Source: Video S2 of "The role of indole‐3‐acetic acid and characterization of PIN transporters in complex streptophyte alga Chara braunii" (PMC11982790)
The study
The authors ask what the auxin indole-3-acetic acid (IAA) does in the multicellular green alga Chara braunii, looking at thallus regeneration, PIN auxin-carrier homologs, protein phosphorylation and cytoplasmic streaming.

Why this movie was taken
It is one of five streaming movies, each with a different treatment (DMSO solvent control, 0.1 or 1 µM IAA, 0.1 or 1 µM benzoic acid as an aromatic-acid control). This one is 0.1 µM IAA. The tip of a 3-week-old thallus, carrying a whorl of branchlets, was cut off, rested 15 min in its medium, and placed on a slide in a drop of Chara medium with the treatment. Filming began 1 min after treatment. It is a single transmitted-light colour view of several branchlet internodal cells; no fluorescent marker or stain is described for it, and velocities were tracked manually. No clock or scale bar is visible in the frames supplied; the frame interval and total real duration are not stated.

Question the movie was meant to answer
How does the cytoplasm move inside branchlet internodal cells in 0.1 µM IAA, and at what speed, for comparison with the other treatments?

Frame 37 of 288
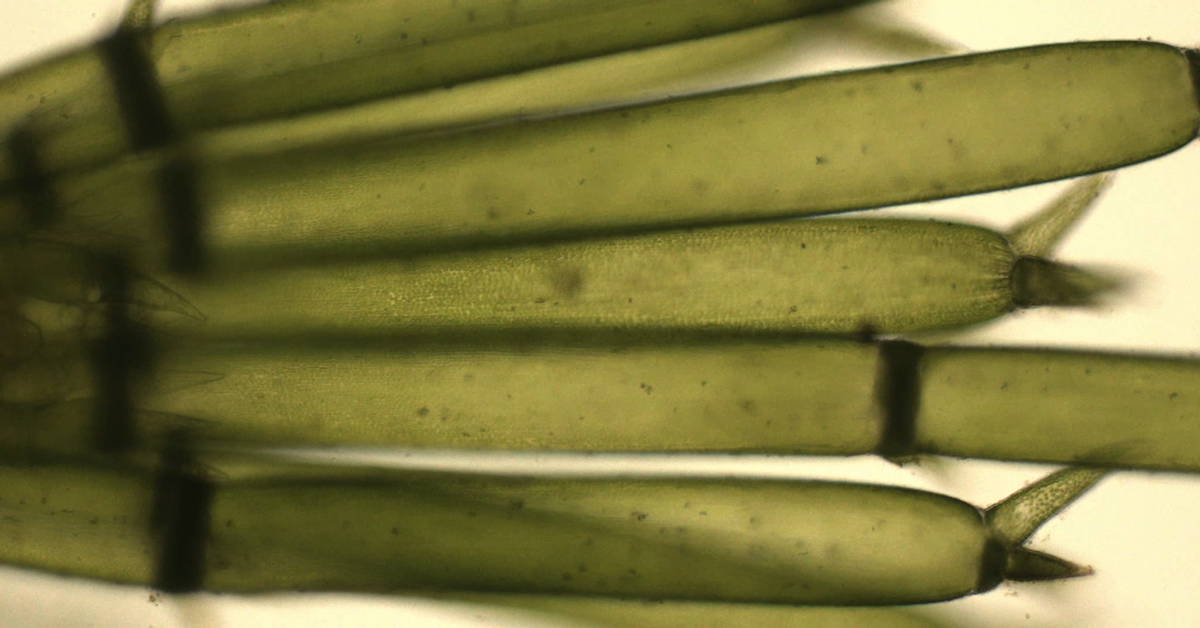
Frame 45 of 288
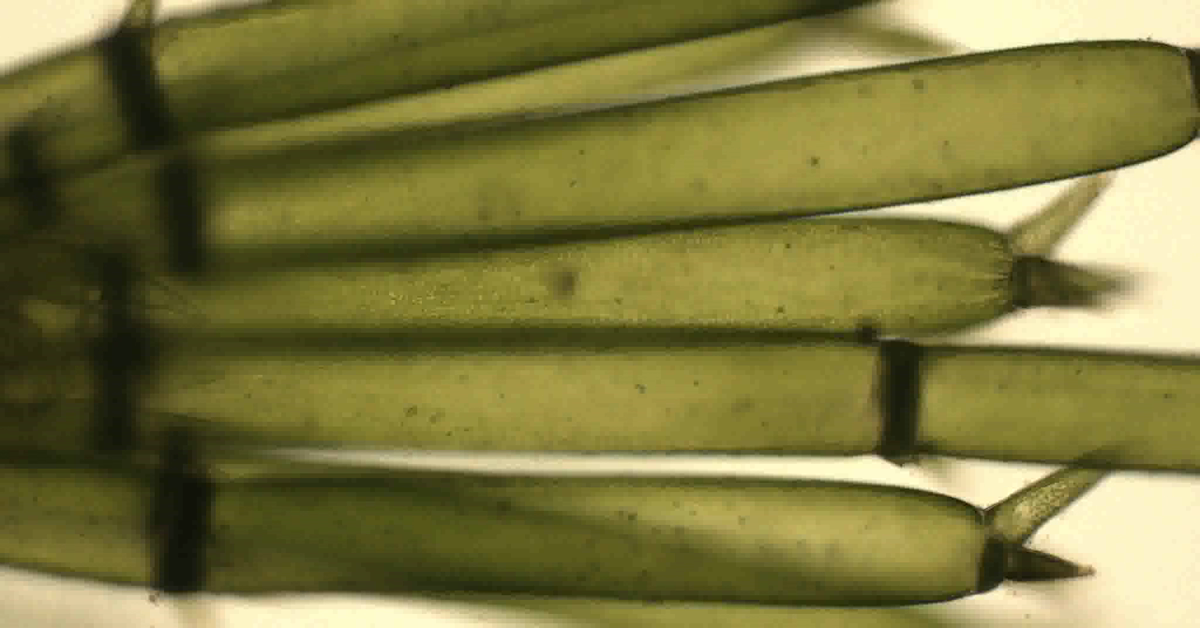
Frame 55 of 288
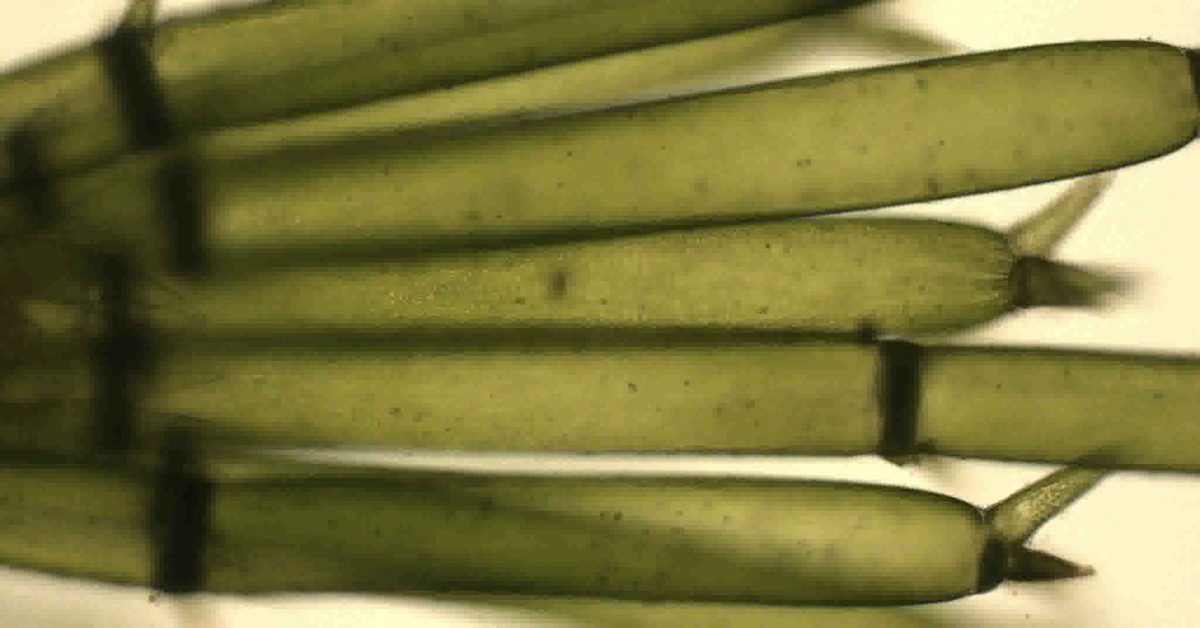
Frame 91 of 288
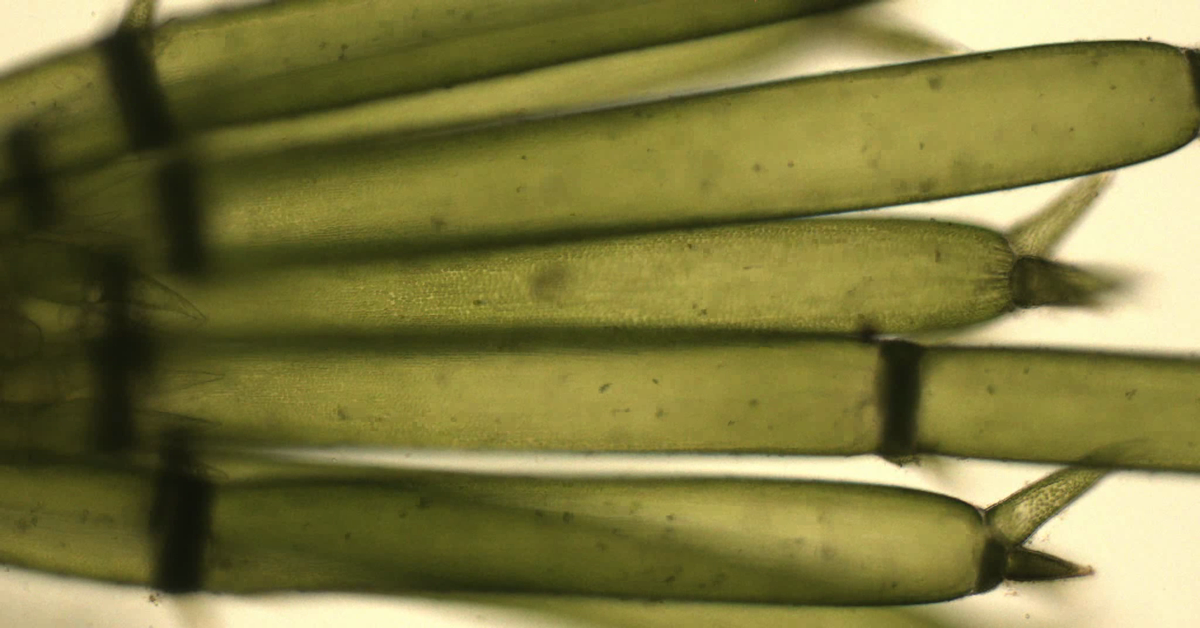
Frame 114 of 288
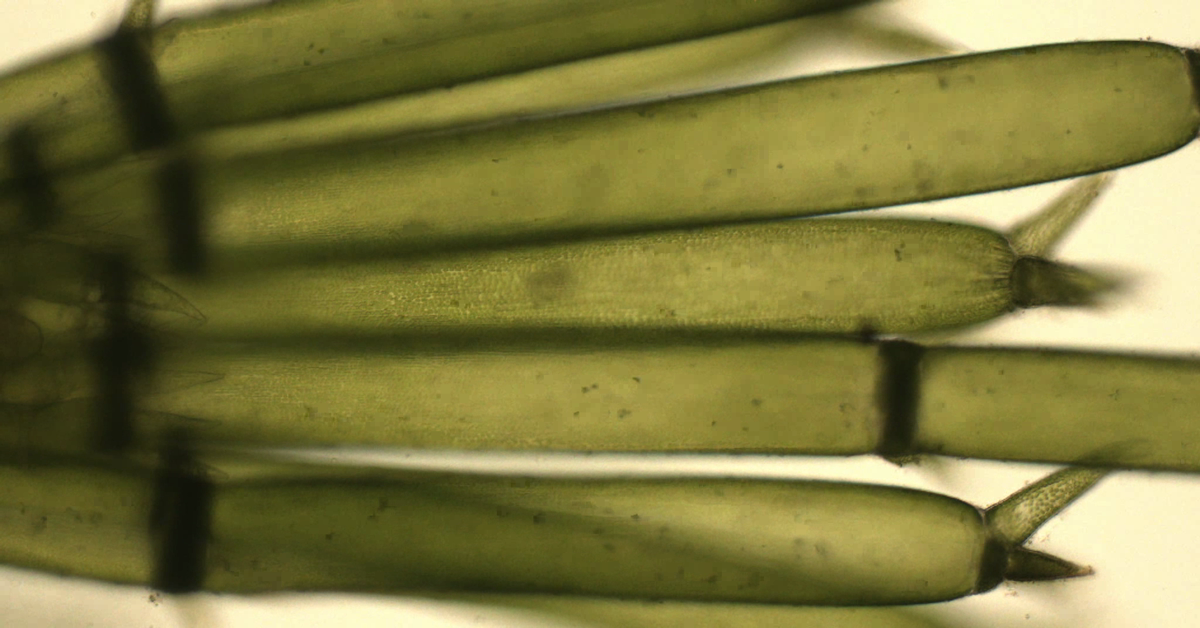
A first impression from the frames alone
The body becomes compact twice and broad in between, which a single passage through focus cannot explain. The body is broad at the start, narrow and dark around frames 55-66, broad and faint around 91-125, compact again around 205-238, then broad and oblique from about 255. The notes explain individual changes as tumbling or depth shifts, and read the late blur as sinking further. A body moving one way in depth should come into best focus only once, so two compact phases about 150 frames apart favour a flattened or irregular body turning over, seen alternately edge-on and face-on. Established fluid mechanics says a non-spherical particle in shear tumbles periodically, and its period reports the local shear rate. The late compact look at frames 274-279 is excluded because the ragged cluster then overlaps the body.

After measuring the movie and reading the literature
A lump inside an algal cell turns over
One large irregular lump inside a Chara branchlet cell narrows, widens, narrows and widens again along one direction only, as a flattened object would if it rolled over about three quarters of a turn while passing between the cell's two opposite streams.

What could not be tested comes first. There is one body in one cell, no z-stack, no time or length scale, and less than one full turn. A strict mirror-image test did not settle the matter, and no other movie gives a clean repeat.

The pointed-tip middle cell in 0.1 uM IAA carries a diffuse body nearly half as wide as the cell. Its width along the cell falls from 12.3 px to 6.8 by frame 55, recovers to 13.4 by frame 118, falls to about 8 near frame 230 and rises again. So the two compact phases are real. They are a narrowing along one axis, not a general shrinking, and sharpness has no second peak. Focus changes or stage movement (drift at most 0.05 px) do not explain this.

Does it turn over? A body rolling about an axis across the cell should keep its darkness profile along that axis while its rows swing from side to side. The cross-cell profile is nearly constant (misfit 0.039), the profile along the cell is not (0.105), and row offsets reverse at both narrow phases. One rotation near 350 frames explains 70% of their variation, above a surrogate limit of 49%; 7 of 8 bands fit and one fails. Width and tilt independently give about 340 and 360 frames. The film therefore shows about three quarters of a turn or slightly more.

Some results do not fit a rigid body. Total darkness falls from 469 to about 290, height varies by about 3 px, and simple mirror comparisons favour turning only for some templates. Some squeezing probably accompanies the turning.

The cause is inferred. Near particles run left at 1.35-2.1 px/frame and deep material right at about 2, by eye. The body drifts left, stops near frame 97 and drifts right, as if crossing between the streams. Its dark element moves leftward through both narrow views, less clearly in the second. The estimated shear, 0.037 per frame for a round cell, is close to the 0.036-0.045 needed. Active turning, known for Chara chloroplasts, is not excluded.

A ring-shaped body in the DMSO movie changes view and regains it, but it may simply turn in the plane at the cell end. No auxin effect can be claimed. The paper tracks only particle speed. Velocity gradients in Nitella are known, and tumbling in shear is established physics. This is a real, largely expected case of a known kind.

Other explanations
1. Bobbing through focus: about 3%. Blur changes both axes and cannot reverse row offsets; sharpness/peak has no second maximum (0.134 start, about 0.10 f55, 0.09 f226).
2. Stage refocus or compression: <1%. Drift <=0.05 px and other particles stay sharp.
3. Squeezing or internal rearrangement without turning: about 7%. Varying height and darkness favour some contribution; the mirror test does not exclude it. It does not predict matching periods in width, tilt and row offsets.
4. Pure in-plane rotation: about 1%. It would not change half-maximum area threefold.
5. Loose cluster at different depths: about 2% as sole cause.
Cause, if it turns: shear is favoured; active turning by actin rings, known for Chara chloroplasts (PMC12086157, opened), is not excluded (about 10%); wall contact is untested.

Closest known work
- PMC12086157 (passages opened), nearest: detached Chara chloroplasts turn actively through surface actin rings. Same: a body turning in a streaming characean cell. Different: small organelles and motor-driven.
- PMC4690613 (passages opened): vacuolar and cytosolic velocity gradients in Nitella. Same: the gradient that could turn a body. Different: tracer translation; none of the returned passages describes turning.
- PMC4958633 (passages opened): review mentioning rotating chloroplasts in isolated droplets.
- PMC7896509 (passages opened): compartment isolation, not relevant.
Jeffery tumbling is established physics; no paper on it was opened. Left as new: one measured example of a large inclusion turning while it reverses travel direction in an intact branchlet cell. Older closed literature was not searched.

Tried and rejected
- First crop cut off the body; redone.
- Mirror image as decisive evidence: withdrawn after a check.
- S1 as a clean replicate: withdrawn; no mirror view and end-of-cell turning.
- Automatic deep-stream speed: weak, and rows 264-294 are dominated by the body.
- Left/right sharpness as a depth cue: weak in the second passage and confounded by darkness.
- Uniform rotation: only approximate, since width, tilt and row moments prefer 320-360 frames.
- Real-time shear: not given.

